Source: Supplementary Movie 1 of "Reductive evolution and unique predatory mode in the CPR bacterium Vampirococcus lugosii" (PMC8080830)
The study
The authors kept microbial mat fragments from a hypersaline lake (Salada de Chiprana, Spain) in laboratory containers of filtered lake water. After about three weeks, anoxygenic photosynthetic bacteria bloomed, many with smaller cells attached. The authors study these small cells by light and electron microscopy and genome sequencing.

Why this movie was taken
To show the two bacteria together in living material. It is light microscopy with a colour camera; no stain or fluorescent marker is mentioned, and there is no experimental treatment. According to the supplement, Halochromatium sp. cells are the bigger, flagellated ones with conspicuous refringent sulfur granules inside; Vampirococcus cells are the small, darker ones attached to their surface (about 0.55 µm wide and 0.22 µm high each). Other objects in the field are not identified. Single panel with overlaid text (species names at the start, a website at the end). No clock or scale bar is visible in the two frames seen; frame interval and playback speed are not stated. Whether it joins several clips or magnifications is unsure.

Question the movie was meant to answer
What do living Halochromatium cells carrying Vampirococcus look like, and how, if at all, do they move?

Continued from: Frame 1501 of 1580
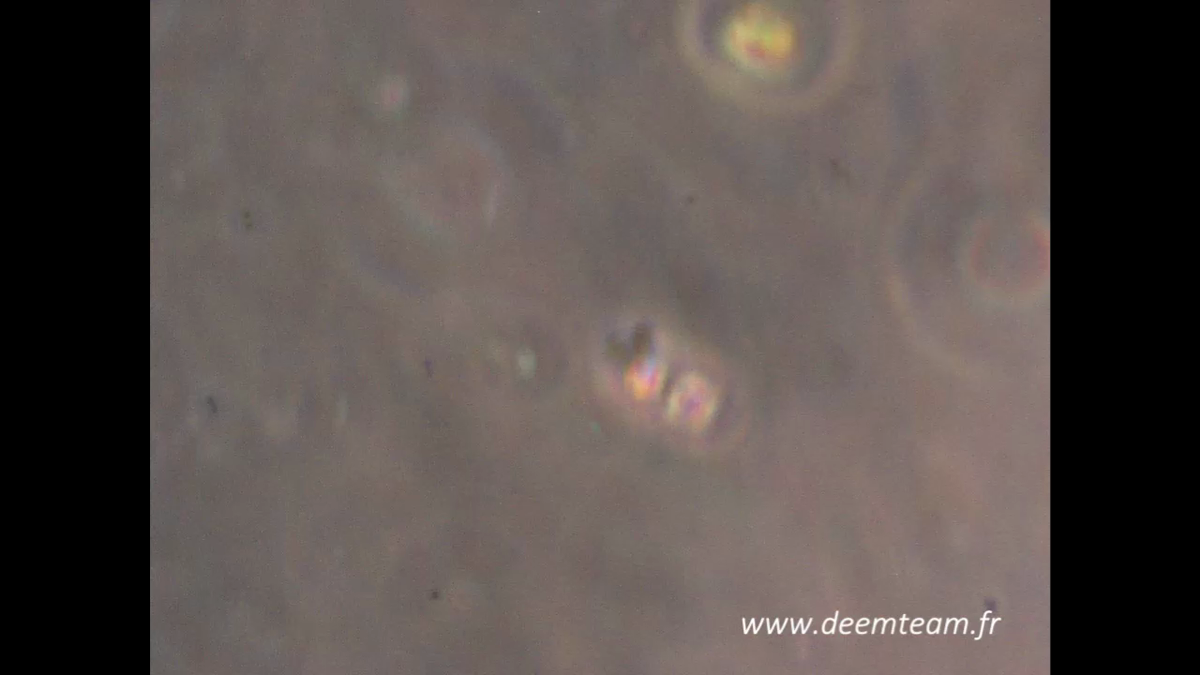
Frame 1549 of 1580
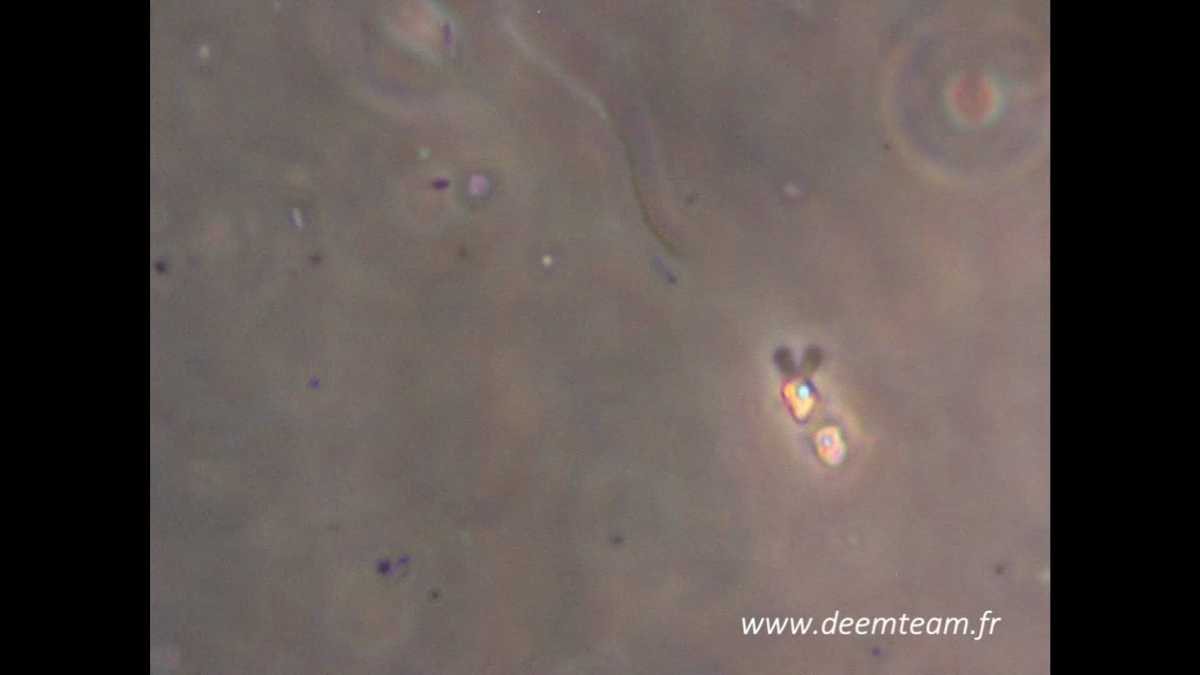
The infected host, a joined pair of sulfur-packed lobes and probably Halochromatium, is still propelling itself with its Vampirococcus attached. Relative to an unrelated haloed cell, it covers a little over two of its own lengths, counting the load. Its steps are fairly even and then shorter toward the end, while its axis swings from nearly level to steep and its path curves with it. The unloaded lobe generally leads. The slowing need not be a weaker motor: the host blurs into a ring midway, so part of its travel is probably through depth, and later refocusing recovers it.

The sharp final view shows two elongated, dark prongs splaying from the loaded lobe's end. Each is longer than wide, whereas a single Vampirococcus is flattened, which supports two short stacks, though individual cells are not resolved. The loaded lobe still holds bright sulfur, which does not show that its cytoplasm is intact.

The lobes move together across their gap, so they are probably still linked. The filament behind stays with the neighbours, again excluding it as the host's flagellum.

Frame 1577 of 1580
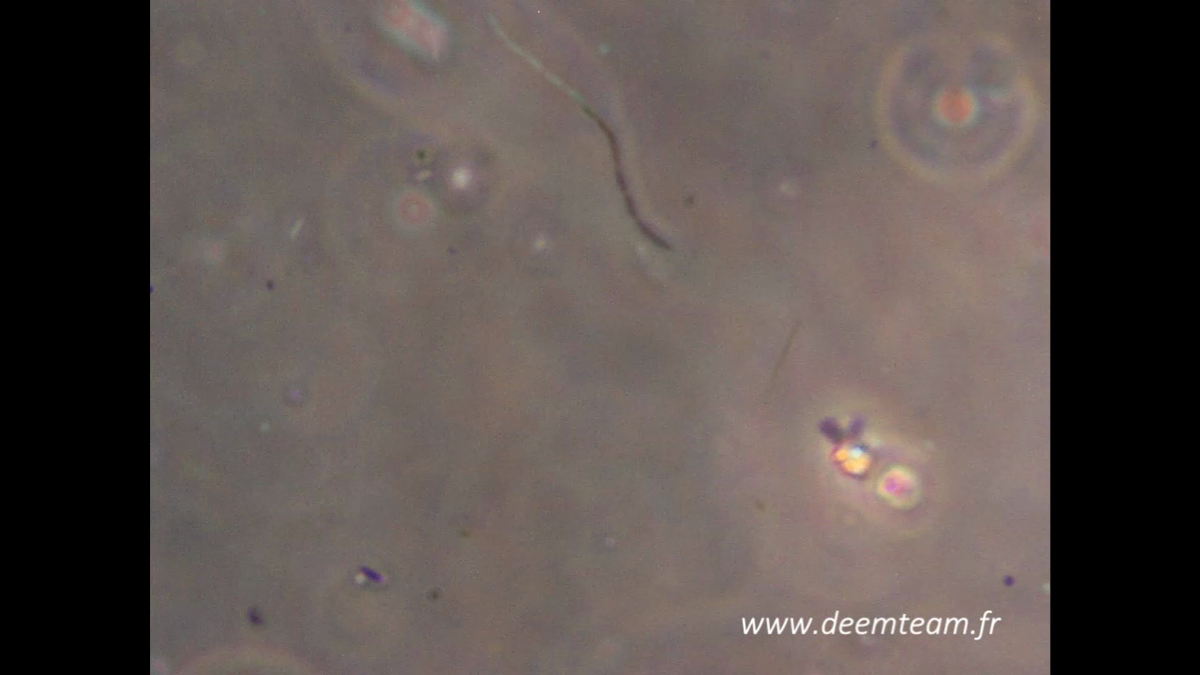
The infected Halochromatium pair, as I presume it to be, keeps its Vampirococcus to the end, but its swimming changes from steady progress to turning almost in place. It first advances about three-quarters of its length, unloaded lobe ahead, while unrelated cells drift slightly the other way. It then nearly stops and shifts sideways by a fraction of a length. The lobes take turns being sharp while the other is haloed, so the host is tilting through depth; a change in flagellar thrust is possible, but travel along the viewing axis could also hide progress.

The fork closes to one prong, shortens to a small dark spot and opens again. Rolling and tilting explain this better than detachment or rearrangement, and the short spot is probably a prong seen nearly end-on.

The lobes' spacing ends unchanged, so division has not visibly advanced. A faint strand appearing behind does not visibly reach the host, so it cannot be called its flagellum. Carrying this load is compatible with motility, but its cost remains unmeasured.

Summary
Halochromatium is a phototroph that stores sulfur and swims with flagella. Vampirococcus is a tiny CPR bacterium that probably takes its building blocks from this host. The movie joins several fields, so it does not follow one infection, and no time scale is given.

A two-lobed host carried at least three dark cells, at its waist and free end, moved under a body length, then nearly stalled (frames 1–235). In a mat fragment, a sulfur-laden cell circled in a clearing with a dark body on its inner flank, and a second cell with a possible load turned at the mat edge (273–481). In open liquid, one host swam with tuft and small load both at the rear pole (about 490–712). Another, with a larger polar load, backed up, reversed and swam on load first (733–about 910). A joined pair carrying a waist cell circled about seven times within one body length, rolling and sometimes reversing, then only rocked (about 916–1312). A last pair swam through depth with two dark prongs attached, then turned almost in place (about 1321–1577). I saw no arrival, detachment, lysis or completed division.

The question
The movie answers partly. It shows clearly that living hosts carrying Vampirococcus can still move. They are sulfur-packed cells, single or as two joined lobes, with dark rounded bodies or short prongs at a pole, flank or waist (frames 1, 433, 658, 829, 1045, 1549). They swim freely forward and backward, roll, and circle in place. The best evidence is frames 733–910 and 1321–1549, where loaded hosts travel several of their own lengths relative to unrelated cells; frames 916–1245 show confined circling. Attached cells move with the host, and I saw none move independently. A polar flagellar tuft is visible on two loaded swimmers. Identification rests on shape and the caption. Speed, any cost of infection, and feeding itself remain unanswered.

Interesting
First, two loaded hosts circle within about one body length, mostly with the attached body on the inner side (frames 277–478, 928–1069). The body might help anchor the host to a surface, or this may be ordinary circling near glass or on a tether. Drag from the load does not set the direction, because the pair keeps the same sense of turning after it rolls and the body faces outward (about 1093–1129). Confidence is low; tracking loaded and unloaded cells near to and far from the glass would test it.

Second, attached bodies form prongs longer than wide (1549, 1577), although a single Vampirococcus is flattened. They may be stacks made by division on the host, or by successive arrivals. I am fairly confident of multiple cells, but not of their origin. Electron microscopy, live time-lapse and a specific FISH probe on fixed samples could help.

Third, load, flagella and heading are not locked together. One swimmer has load and tuft at the same rear pole (505–712), another has them at opposite poles (829–850), and that second host swims both load last and load first (733–808). Vampirococcus may bind without regard to the flagellar pole. Confidence is good on heading, moderate on flagella; flagellar staining with tracking of loaded and unloaded cells would test this and measure any cost.

